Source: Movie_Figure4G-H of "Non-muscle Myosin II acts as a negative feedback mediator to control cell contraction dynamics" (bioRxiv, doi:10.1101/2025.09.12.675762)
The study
The authors examine the signal network that controls cell contraction dynamics in adherent mammalian cells (Rho, its activator GEF-H1, the kinase ROCK1, non-muscle Myosin II and actin), using simulations, long-term perturbations and rapid light-controlled perturbations.

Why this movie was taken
It tests a whole-cell version of a photochemical targeting method. A U2OS cell expresses mTurquoise2-ROCK1-eDHFR (left panel, the perturbation construct), mCherry-non-muscle Myosin heavy chain IIa (right panel, the readout) and a plasma membrane HaloTag receptor labelled with mCitrine (not shown). A 405 nm pulse in TIRF mode, given at time 0 according to the legend, uncages a chemical dimerizer across the cell attachment area; this is designed to link ROCK1 to the receptor. Both panels are TIRF images of the same cell in grey scale, so signal comes from within about 100 nm of the attachment surface. Frames are 8 s apart (7.5 per min); the printed clock runs from 00:00 to 14:32 min:sec. Scale bar 10 µm.

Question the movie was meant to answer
Do the ROCK1 and Myosin IIa signals at the attachment surface change after the light pulse, and if so how, when and where?

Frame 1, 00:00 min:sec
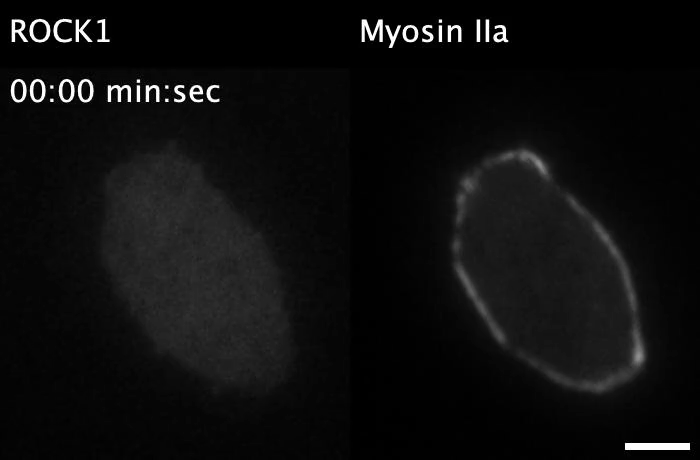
Non-muscle Myosin IIa is the contractile motor of this adherent U2OS cell: its bipolar filaments pull on actin, and the cell resists that pull through its attachments to the substrate. From other work, active Rho binds and activates ROCK1, which promotes myosin filament assembly and activity by phosphorylating the regulatory light chain and inhibiting the phosphatase that reverses this. GEF-H1 activates Rho upstream, and contraction can feed back on that network. The experiment bypasses the Rho step for localisation: uncaged dimerizer should tether ROCK1 to plasma membrane receptors, testing whether moving the kinase is enough to change myosin at the attachment surface.

In this frame, at the nominal time of the pulse, ROCK1 looks mostly cytosolic, giving a dim, nearly even signal across the attachment area with no obvious enrichment at the edge. Myosin IIa is already organised: it forms a narrow, almost continuous band along the cell margin, strongest at a few corners, while the central surface holds little and shows no clear fibres. This band is probably a peripheral actomyosin bundle that keeps the smooth, oval edge under tension, although actin and force are not imaged. The sparse centre leaves room to detect new myosin there.

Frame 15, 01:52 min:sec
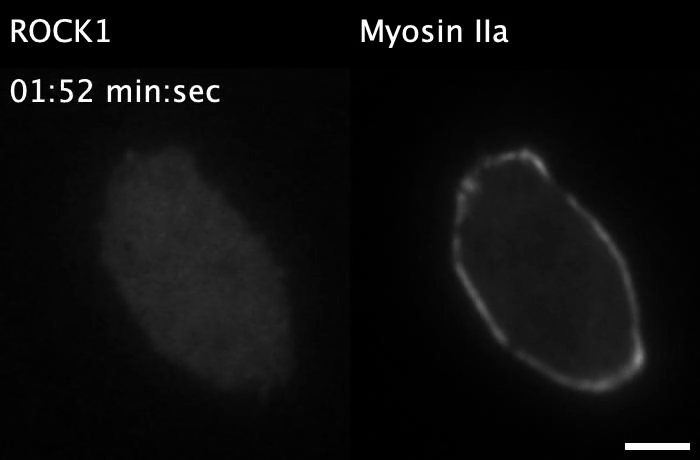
The contractile system holds steady over these two minutes, with no detectable recruitment of ROCK1 to the membrane. ROCK1 stays as dim and even across the attachment area as at the start, so most of it is probably still diffusing in the cytosol. Myosin IIa keeps its peripheral band, its strong corners and its sparse centre, as expected if its upstream kinase has not been relocated.

This is slower than expected for a pulse at clock zero, because in other work uncaged dimerizers recruit cytosolic proteins within seconds (PMC7710677). Perhaps the printed clock includes a baseline before the pulse; inefficient uncaging or slow capture are alternatives.

The cell is not inert: cytosolic ROCK1 fills small points at the margin that come and go within tens of seconds. The largest forms at the upper end, with smaller ones at the lower end and along the flank between them. They are probably brief actin-driven protrusions, while the myosin band behind them stays put, suggesting balanced tension and adhesion.

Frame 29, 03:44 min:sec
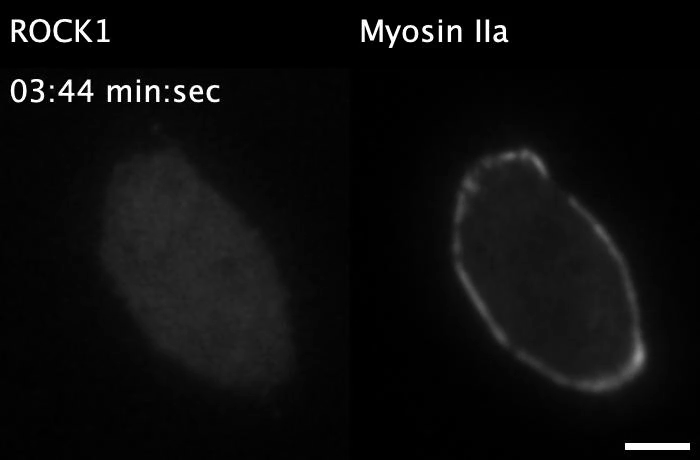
The contractile system is still close to rest: after nearly four minutes ROCK1 remains dim and even across the attachment area, so membrane capture is still undetectable. Such a long plateau makes slow capture less likely and favours a baseline recorded before the pulse, although failed uncaging would look the same.

Myosin IIa keeps the same overall peripheral band and sparse centre, but not every part is static. A gap in the band, on one flank near the upper end, deepens slightly, and a faint wisp of myosin just inside the opposite, lower end of that same flank becomes a little clearer. Filaments are therefore probably turning over, and a little assembly occurs without any ROCK1 relocation. Averaged over the cell, however, myosin does not drift, so a later general rise would be easier to attribute to ROCK1.

Outside the band, brief ROCK1-filled points keep appearing at both ends and along the flanks, without lasting advance of the margin. These are probably small protrusions that fail to establish stable adhesion.

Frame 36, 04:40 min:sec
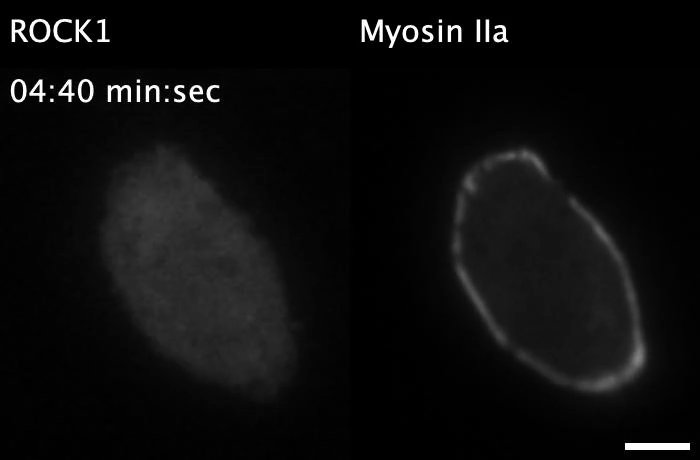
ROCK1 probably begins to collect at the attachment surface at the very end of this interval. Its signal stays flat through 04:32, then rises by about a fifth in one 8 s step at 04:40, most clearly in the upper half of the cell, and the cell stands out better from its surroundings. A sudden start fits a pulse delivered just before this frame, with freed dimerizer beginning to link cytosolic ROCK1 to its membrane receptors. The uneven start might reflect local differences in illumination, receptor density or membrane contact. One frame is thin evidence, and 405 nm light could itself briefly affect the mTurquoise2 readout, so the rise must persist to count as capture.

Myosin IIa does not respond yet, keeping its marginal band and mostly sparse centre. That is expected if ROCK1 has only just arrived, since light-chain phosphorylation and filament assembly must follow. The faint wisp inside the lower part of the flank has sharpened into a small branched structure, but it did so before ROCK1 rose, so it belongs to the cell's own activity. The small protrusions along the upper flank and tip continue as before, so they are not a response to the pulse either.

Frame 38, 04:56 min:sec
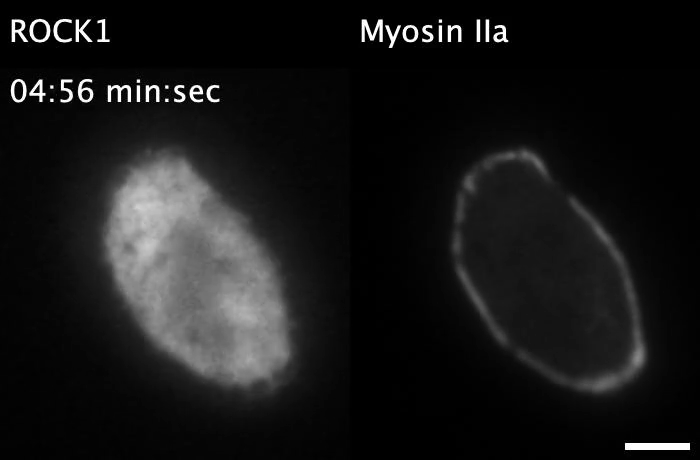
The plasma membrane is now capturing ROCK1 rapidly: the signal at the attachment surface rises severalfold within 16 s, with a large step by 04:48 and a further gain by 04:56. This continuing rise confirms that the faint increase at 04:40 was the onset. It fits freed dimerizer linking cytosolic ROCK1 to receptors, and the printed clock therefore very probably includes a baseline of about four and a half minutes before the pulse.

ROCK1 accumulates across the whole surface but unevenly, fastest in the upper part and at the flanks, and more slowly in an elongated central zone. The nucleus probably lies above this zone, leaving only a thin cytosolic layer to supply ROCK1; fewer receptors or looser membrane contact there could look the same.

Myosin IIa keeps its marginal band and sparse centre, so ROCK1 arrival precedes any visible myosin response. Phosphorylation may already have begun, but filament assembly is not yet detectable.

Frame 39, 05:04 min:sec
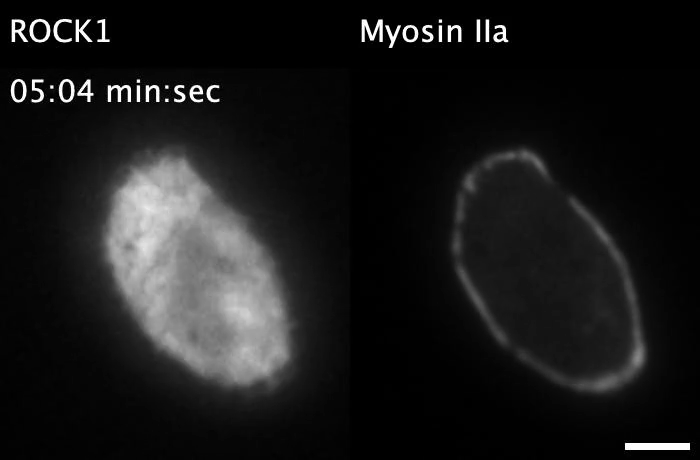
Membrane capture of ROCK1 continues but is already slowing: the signal at the attachment surface rises again in these 8 s, by about half the size of the step before. Such early slowing is expected if the freed dimerizer, the nearby cytosolic ROCK1 or the available receptors are being used up; this frame cannot say which is limiting.

The gain follows the existing pattern almost in proportion, so the upper flank and a patch beside the elongated central zone stay ahead while that zone stays weaker. Tethered ROCK1 has had little time to even out, since freely mobile membrane receptors typically diffuse only a micrometre or two in 8 s, and less if they are immobilised on the substrate as in related experiments (PMC7710677). Whether the centre later catches up will help separate slow supply beneath the nucleus from a lasting difference in receptors or membrane contact.

Myosin IIa shows at most the beginning of a response about 24 s after the first rise in ROCK1: parts of the marginal band are slightly brighter, by about 5% overall, while the centre remains sparse. The cell outline has not contracted.

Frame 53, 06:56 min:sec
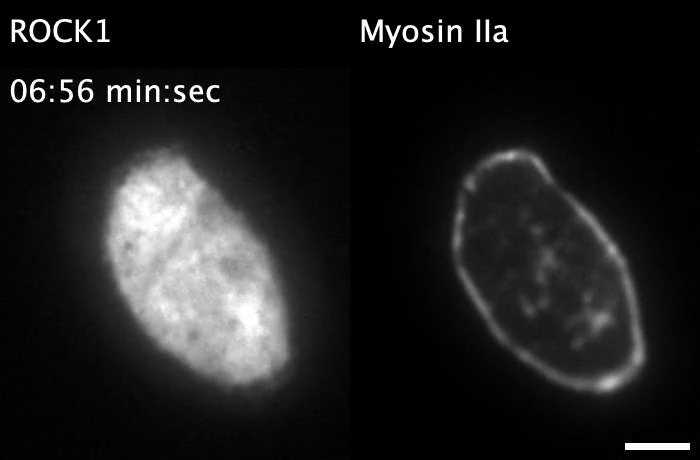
Myosin IIa now assembles at the attachment surface, first along the margin and then in the centre. The marginal band brightens unmistakably by 05:20, about 40 s after ROCK1 began arriving, and faint central foci are clear by 05:44, then brighten and join into short clusters by 06:56. ROCK1 probably drives this by raising light-chain phosphorylation, directly and by inhibiting the phosphatase, which favours filament assembly.

The foci brighten in place rather than streaming in from the margin, so local assembly seems likely, though existing cortical filaments could also be drawn into the TIRF zone. The largest cluster, in the lower part of the cell, grows from the faint wisp present before ROCK1 arrived, so ROCK1 there probably amplifies an existing actomyosin site; other foci arise where none was visible.

ROCK1 is near a plateau, and the central zone has largely caught up, favouring slow supply there over a lasting lack of receptors. The largest cluster overlies a ROCK1-rich patch, but others form in the formerly weak centre, while the ROCK1-rich region near the upper end gains few. Local actin or myosin supply probably also matters.

The marginal band is now about 60% brighter than at baseline and its gap is filling. Small edge protrusions become fewer. The outline barely changes, so adhesion probably still balances any added tension.

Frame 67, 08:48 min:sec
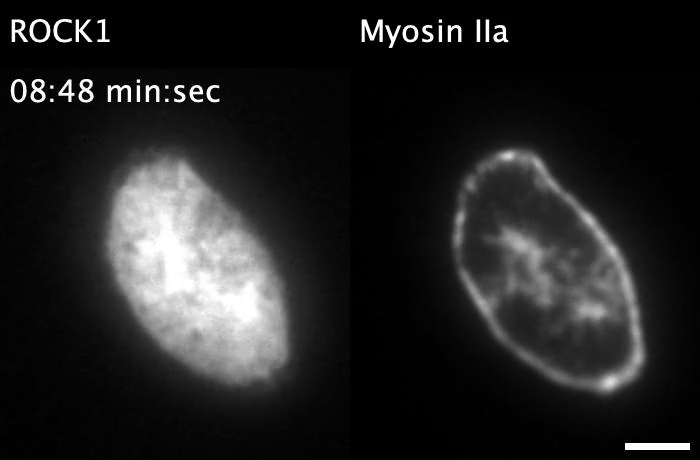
The Myosin IIa network is growing and starting to contract on itself. The scattered clusters join into a branched mesh, and by 08:32 strands radiate from its brightest nodes, some reaching toward the margin. In the lower part of the cell, a small focus travels about 3.5 µm in some 45 s and fuses with the largest cluster, which is one compact node by 07:44; a second node builds up at the mesh's upper end from then on. Total myosin keeps rising throughout. Filament assembly therefore probably continues, but filaments now also pull on shared actin and gather one another, adding convergence to the in-place growth seen earlier.

ROCK1 now concentrates in two central patches that broadly match these myosin nodes, while the region near the upper end loses its lead. Membrane-tethered ROCK1 is perhaps swept inward with the contracting cortex, which would reinforce myosin activation there. ROCK1 binding to actomyosin, or membrane folding or pressing closer to the glass, could look similar; the receptor channel would help distinguish these.

The marginal band strengthens further and its former gap closes, completing a continuous ring. The outline barely moves, so adhesion probably still holds the edge while contraction reorganises the interior.

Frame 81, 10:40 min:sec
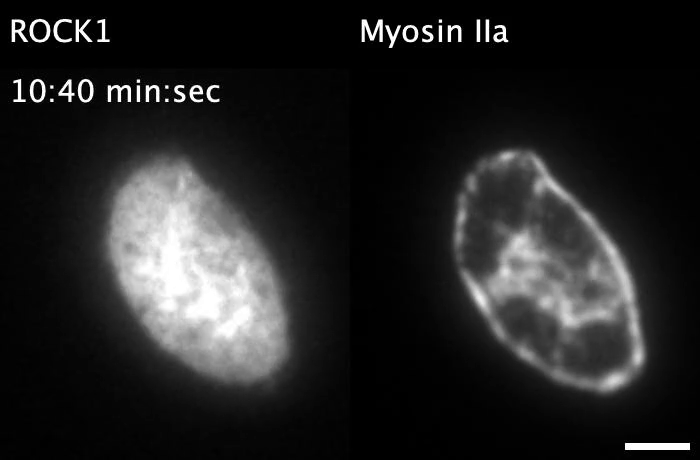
The Myosin IIa network is coupling to the margin, turning from separate nodes into a connected contractile mesh across the middle of the cell. By 09:28 the upper node has a broad bridge to the left margin, and by 09:44 the lower cluster has condensed into an arc that extends to the right margin. Thinner strands then become clearer toward the former gap in the marginal band and, by 10:24, toward the lower edge.

Tension along these connections probably aligns filaments into bundles, since the arc sharpens and the marginal band brightens where the left bridge joins it. The areas between strands stay myosin-poor but do not lose myosin, since even they brighten slightly, so they are probably places where assembly is weak rather than regions being emptied. The outline barely moves: the left and lower flanks draw in by only 0.2 to 0.4 µm compared with the baseline, suggesting largely isometric pulling against adhesions.

ROCK1 resolves into a finer central network, broadly resembling the myosin mesh, with a faint strand near the former gap. Elsewhere its signal weakens slightly, consistent with inward sweeping or binding to actomyosin, though bleaching could contribute. Small edge protrusions are now scarce.

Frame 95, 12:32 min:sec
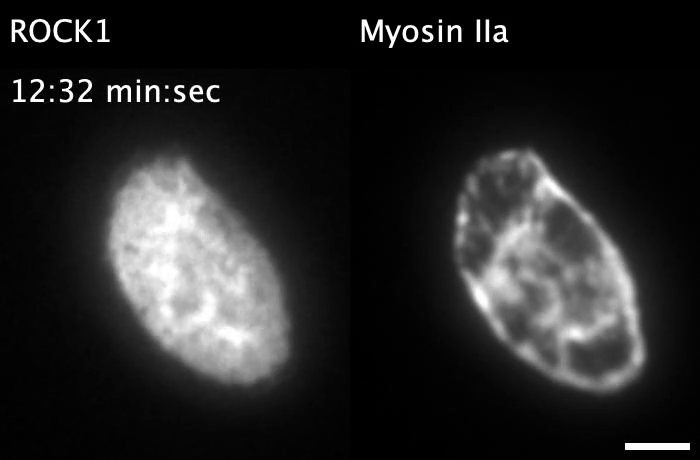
The Myosin IIa mesh becomes a framework that spans the cell and is anchored at several points on the margin. By 11:36 the thin strand to the lower edge is a sharp, continuous bundle, and by 12:16 the upper node has drawn out into an oblique band running from the left margin toward the former marginal gap, now one of the brightest sites on the ring. Tension between anchored ends probably aligns filaments along these lines, while the left node and the lower junction concentrate myosin where strands meet. The middle of the mesh opens into smaller gaps while total myosin still rises, so contraction and assembly are remodelling it rather than collapsing it to one point. Near the upper end, previously sparse, faint foci and strands appear by 12:16, suggesting late local assembly or spread of the network.

ROCK1's broad central patches thin into curved strands. Some follow the myosin mesh, such as the lower arc, but the overall match is looser than two to four minutes earlier, because the brightest marginal myosin has no matching ROCK1. This fits partial co-movement with, or binding to, actomyosin; overall dimming may include bleaching. The outline still holds apart from a slight inward shift on the left and lower flanks, consistent with largely isometric tension.

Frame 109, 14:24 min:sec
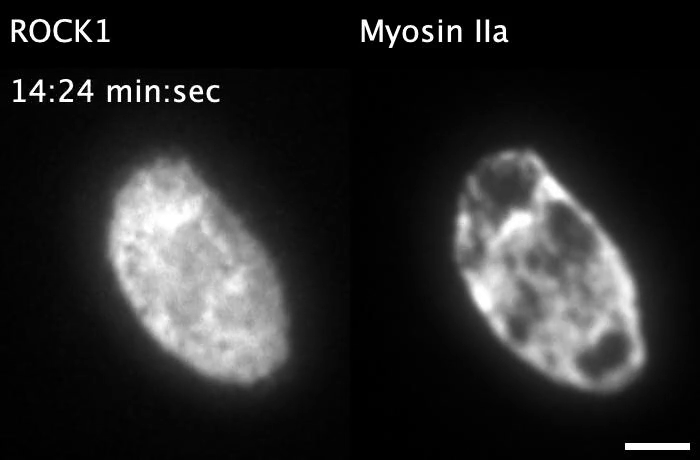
The Myosin IIa network keeps remodelling nearly ten minutes after ROCK1 capture began, and its most intense interior accumulation shifts from the lower arc to the upper band. The upper band condenses into a short, thick bar by 13:28 and stays intense. The bar is pulling myosin in: from 13:04 a late focus between it and the upper tip travels toward it, covering about 3 µm in 32 s, and fuses with it before 14:00. Such speed, about 0.1 µm/s, fits contractile flow rather than turnover. Its departure leaves that area nearly clear, although foci along the left margin remain.

Meanwhile the lower arc loses its sharp peak and broadens into a diffuse mesh, which encroaches on the myosin-poor area beneath it until a smaller, rounder gap remains. Filaments there have probably slackened, dispersed or turned over, so even anchored bundles are not permanent. Total myosin still rises, then begins to level off near the end.

ROCK1 partly follows: its lower strands fade, while a patch already bright at the site of the upper bar gains slightly. That small local gain is not bleaching and fits co-movement or actomyosin binding, but elsewhere the two patterns agree less than before. The outline still holds, so tension is probably being redistributed internally.

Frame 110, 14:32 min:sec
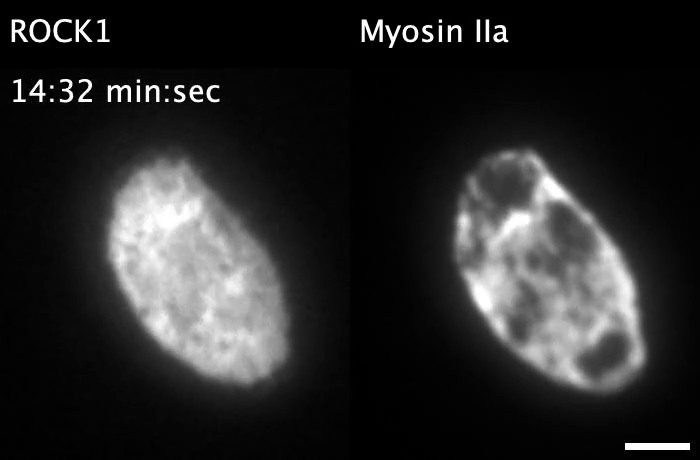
The contractile system does not visibly change in these last 8 s. Myosin IIa keeps its thick upper bar, marginal band and myosin-poor gaps, so the network rearranges over tens of seconds rather than between single frames. ROCK1 remains enriched at the upper bar, and its fine texture shifts only within frame-to-frame variation. The outline still holds.

The movie therefore ends with ROCK1 still held at the attachment surface, nearly ten minutes after capture began. ROCK1 rose first, within seconds and across the whole surface. Myosin IIa followed at the margin within about 40 s and as central foci within about a minute, then became a mesh that kept growing and remodelling. That order, after a quiet baseline, supports ROCK1 recruitment as sufficient to build myosin here. This one cell has no light-only or kinase-dead control, so effects of light or dimerizer are not excluded by the movie itself. In other work with local recruitment, full-length ROCK1 brought in myosin whereas its truncated kinase domain did not, which argues against light or dimerizer alone (PMC13646499). The later patterning probably reflects actomyosin self-organisation, since the initial capture was much broader than the myosin structures that followed.

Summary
Myosin IIa filaments pull on actin against the cell's adhesions, and ROCK1 promotes their assembly by raising light-chain phosphorylation. Until 04:32, ROCK1 stayed dim and even, as expected for a cytosolic kinase, and Myosin IIa formed a marginal band around a sparse centre, with only a faint wisp slowly appearing in the lower part of the cell. From 04:40, the membrane captured ROCK1, with a roughly fourfold rise over baseline by 04:56 and a near plateau, at about five times baseline, by 06:56. The pulse therefore probably came just before 04:40, with the earlier frames as baseline; a companion cell imaged for actin shows the same jump at the same clock time.

Myosin IIa followed, at the margin by about 05:20 and as central foci by 05:44; the largest cluster grew from the earlier wisp. These joined into a mesh by 08:32 and a network connected to the margin by 10:40, while the ring closed its gap. Foci moved and fused, strands sharpened into bundles by 12:16, and the strongest interior accumulation shifted from a lower arc to an upper bar by 13:28, which drew in a focus at about 0.1 µm/s. ROCK1 partly matched the mesh, best around 08:48 to 10:40. The outline drew in by under 0.5 µm, and only on some flanks, so contraction was probably largely isometric, although force was not measured.

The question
Yes, both signals change. ROCK1 rises across the whole attachment surface within seconds, from 04:40, with its steepest gains by 04:56. Myosin IIa rises next, along the margin (05:20) and as local central foci (05:44 to 06:56), then forms a remodelling network (10:40). It keeps increasing until about 14:00, to more than five times baseline in the interior and nearly three times in the marginal band.

The movie answers when and where clearly for this cell, although the pulse time is inferred because the printed clock disagrees with the legend. It answers causation only partly. The quiet baseline and the order of events support ROCK1 driving myosin assembly, but no light-only, dimerizer-only or kinase-dead control is shown. In other work, local recruitment of full-length ROCK1 brought in myosin, whereas the truncated kinase domain did not and ROCK1 lacking its PHC1 domain did so much less (PMC13646499).

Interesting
1. ROCK1 arrives broadly, yet Myosin IIa assembles in patches, one of them seeded by a structure present before the pulse, and leaves lasting gaps. Local actin, existing myosin or self-organisation probably sets the pattern (fairly confident in the mismatch, less in the cause). Imaging actin and phosphorylated light chain in the same cell would test this.

2. Tethered ROCK1 comes to resemble the myosin mesh, but only partly and less so toward the end. Contraction may sweep it inward, or it may bind actomyosin, giving positive feedback; membrane folding is an alternative, and sweeping would be hindered if the receptor is immobilised as in related work (PMC7710677) (tentative). The unshown receptor channel, a neutral tethered protein and a myosin inhibitor such as para-nitroblebbistatin would separate these.

3. Small edge protrusions become scarce after capture, while the outline nearly holds. Higher marginal tension or ROCK1 signalling may suppress protrusive actin, while adhesions bear the load (tentative, since bright ROCK1 could mask faint protrusions). An independent membrane marker, traction force microscopy and a kinase-dead ROCK1 would test this.

